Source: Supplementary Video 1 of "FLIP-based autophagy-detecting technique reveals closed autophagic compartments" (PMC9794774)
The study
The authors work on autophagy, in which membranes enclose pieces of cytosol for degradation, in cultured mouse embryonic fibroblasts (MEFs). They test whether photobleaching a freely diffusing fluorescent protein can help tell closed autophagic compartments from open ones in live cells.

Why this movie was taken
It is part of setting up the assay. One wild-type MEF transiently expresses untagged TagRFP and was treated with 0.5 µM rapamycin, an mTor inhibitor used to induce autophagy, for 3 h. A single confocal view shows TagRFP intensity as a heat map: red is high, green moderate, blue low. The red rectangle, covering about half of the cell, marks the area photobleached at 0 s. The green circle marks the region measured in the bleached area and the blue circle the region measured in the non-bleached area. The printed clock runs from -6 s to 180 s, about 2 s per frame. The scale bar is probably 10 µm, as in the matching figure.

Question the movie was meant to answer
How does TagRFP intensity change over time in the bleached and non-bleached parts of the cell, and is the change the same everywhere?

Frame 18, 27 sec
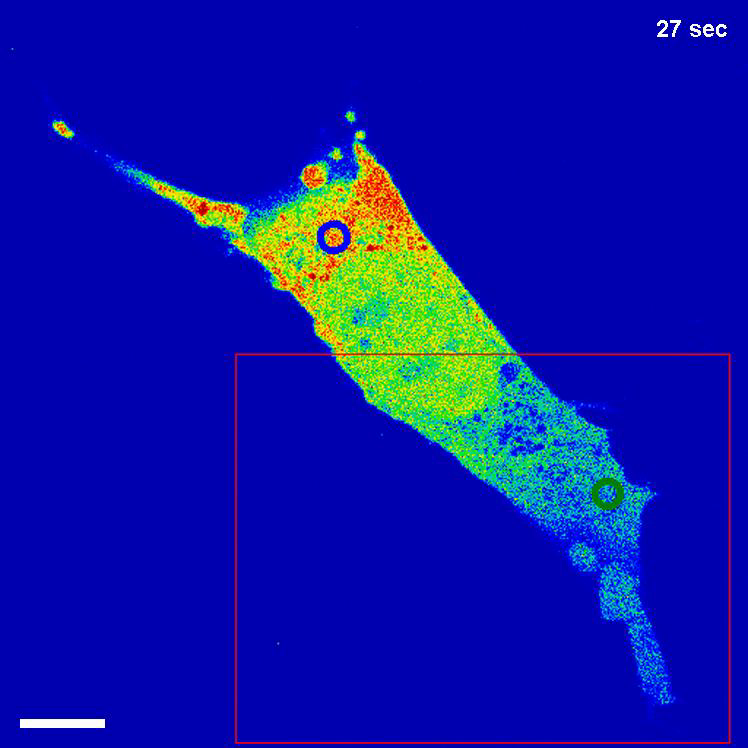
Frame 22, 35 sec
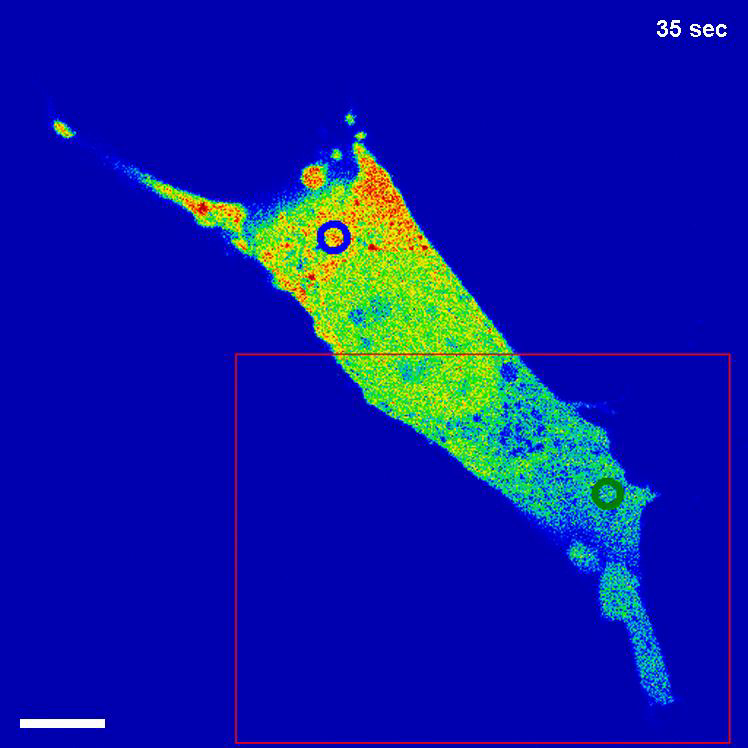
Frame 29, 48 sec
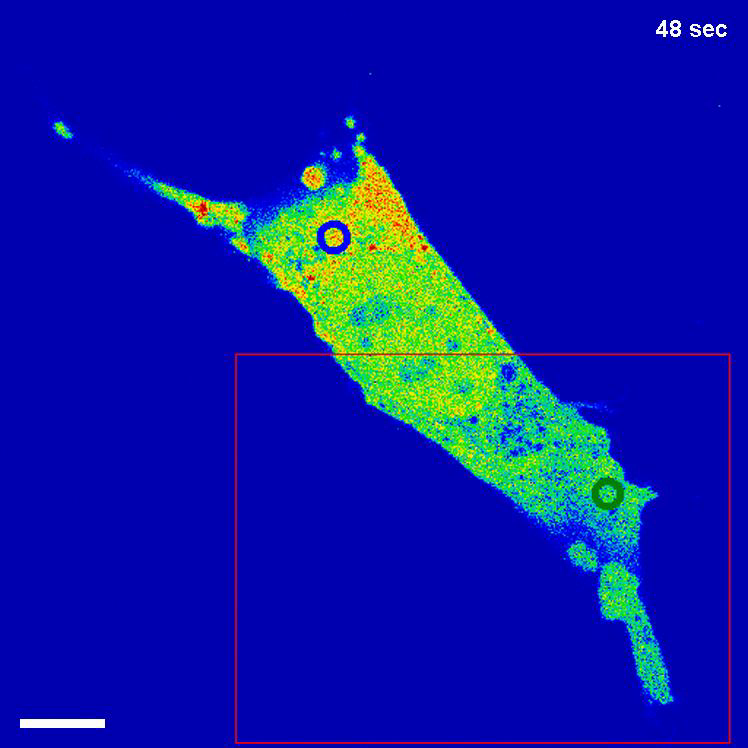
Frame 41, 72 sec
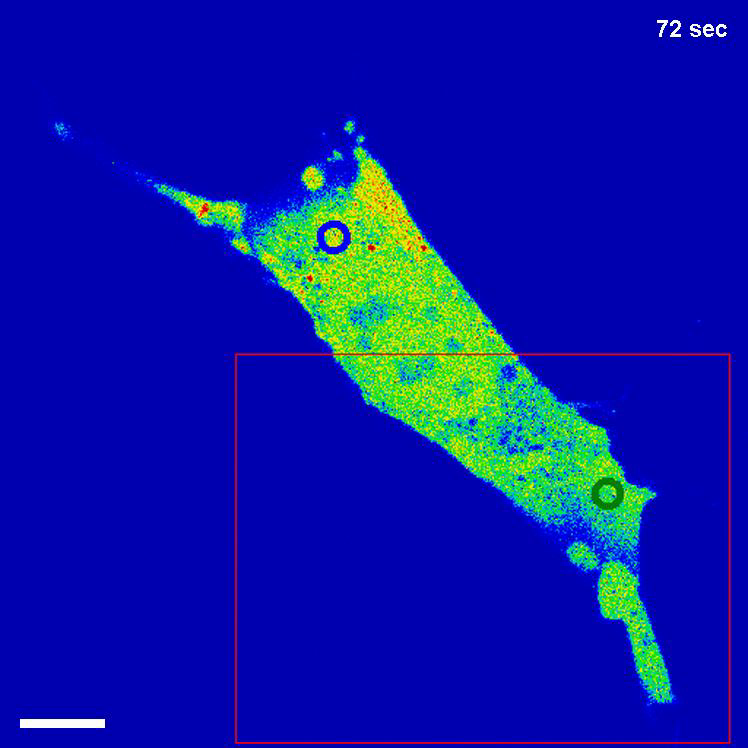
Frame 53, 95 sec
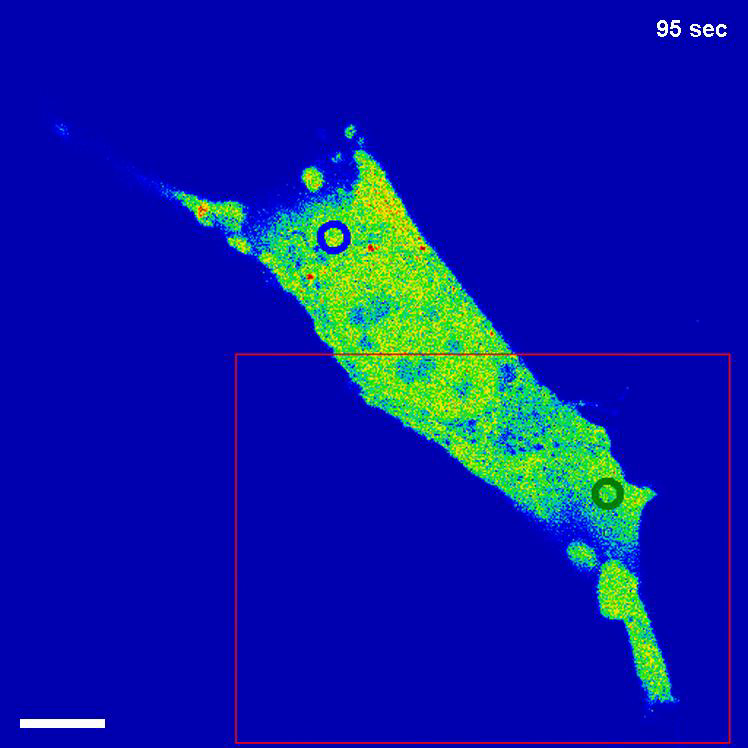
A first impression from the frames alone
Three nearly stationary spots keep near-top TagRFP signal, perhaps too much for a small vesicle that only trapped ordinary cytosol. Seen: the three spots stay near the top of the heat map to the end, with some flicker, while the cytosol around them falls, and they barely move for about 150 s. Inference: a sealed autophagosome should hold TagRFP at about the pre-bleach cytosol concentration. If smaller than the optical section, it should look dimmer than pre-bleach cytosol, because dimmed cytosol shares its volume. Spots that stay near the top may therefore be enriched in TagRFP, as in lysosomes (TagRFP is known to tolerate acid) or aggregates. The small movement also fits an aggregate or a tethered body. This brightness test could help the assay separate simple enclosure from enrichment, but the saturated pre-bleach display prevents a firm comparison.

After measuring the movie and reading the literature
Bright trapped-protein spots are the paper's own puncta
In one cell, three tiny spots stay bright while the surroundings dim, but the paper already marks such spots as sealed recycling compartments, and the clipped display cannot show whether they hold more protein than ordinary cytosol did.

What could not be tested comes first: this single movie of one cell has no LC3 or LAMP1 label, no unclipped intensities and no control movie. Identity and concentration of the spots are therefore inferred.

What is seen is real. After half of this rapamycin-treated fibroblast was bleached, diffusing TagRFP evened out, yet three of three reported spots stayed bright. A blind scan for places above 0.85 of the display for most of frames 18-97 finds exactly these three, and none in the bleached half. Cores end at 0.90-0.96 beside cytosol at 0.46-0.50. The spots are roughly 0.6-0.85 um wide and drift up to about 0.3 um while the nucleus hardly moves.

Persistence is not perfect. At the spot edges, where clipping is only 2-5%, excess over cytosol is steady in C, but integrated excess falls 15% in A and 24% in B. Focus change, imaging bleach and slow leak are not separated.

The reader's inference, that the spots are too bright for trapped ordinary cytosol, is not supported. The pre-bleach display clips: 85% of nucleoplasm pixels are at the top. Rough routes mostly put the true level at 1.1-2 times the top, though early green-circle values (0.58-0.75) contradict a linear display. A 0.6-0.8 um compartment needs about 1.1-1.5 inside with an ordinary section, more with a thick one. The ranges overlap, so plain enclosure is enough, and enrichment is not excluded.

The paper already has the spots. Fig 1B marks them, Fig 1C plots a punctum staying at about 85-90%, and the movie legend calls such puncta autophagic compartments. Puncta rise with starvation and etoposide, and after rapamycin most carry LC3. But autophagy-deficient cells are not empty: roughly 0.4-3 puncta per 100 um2. This cell has about 1.4 for the three spots and 2.7 for all six arrowheads (inferred), within that background. So I put closed autophagic compartments at about 60%, not higher.

The nearest outside paper opened reports that red fluorescent protein accumulates in lysosomes, so the enrichment idea is known in kind. What is left is a small technical caution: the Methods select cells without aggregates from pre-bleach appearance, and in this cell that display could not reveal one.

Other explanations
Likelihoods overlap where a lysosome is also an autolysosome.
1. Enriched autolysosome/lysosome holding long-lived TagRFP (about 18% that enrichment above pre-bleach cytosol is real in at least one spot). For: acid- and protease-tolerant RFP; thick section needs up to 2.7x for a 0.5 um spot. Against: not needed at measured sizes. Untested: LAMP1.
2. Aggregate or other autophagy-independent immobile body (about 20%). For: background puncta in Ulk1/2 DKO and Atg5 KO cells; little motion; the 'no aberrant aggregations' selection used panels like Fig 1B first, saturated in this cell's movie. Against: increases with autophagy inducers; no overlap with ER or mitochondria markers.
3. Slow exchange (open or leaky compartment): possible for B (and weakly A), unlikely for C; F and G fade, by exchange or focus loss.
4. Noise or compression: rejected, 3 fixed positions over 80 frames and 0 in the bleached half.
Absence from the bleached half does not separate 1-2 from simple enclosure.

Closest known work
PMC9794774 (opened; source): same cell, same puncta, marked and plotted; lacks only a size-corrected concentration test, which this movie cannot supply either. 
PMC9385206 (opened, passages): RFP resists proteolysis and accumulates in lysosomes under basal conditions; same idea as the enrichment reading, by reporter processing and not FLIP brightness.
PMC11864615, PMC4207750, PMC10085801 (abstracts in search only, not opened): related lysosomal reporter stability.
Left as new: nothing shown; only the caution that clipping blocks the test.

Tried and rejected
Core decay test: weakened by clipping; replaced by the less-clipped edge test, which partly went against sealing (B, weakly A). Gaussian fits failed for E, F, G, so sizes are for A-C only. Display scaling by Fig 1C is inconsistent early for the green circle. My earlier statement that FLAD puncta are absent in ULK1/2-deficient cells was too strong and is withdrawn. Six searches returned no FLIP test of concentration inside puncta.

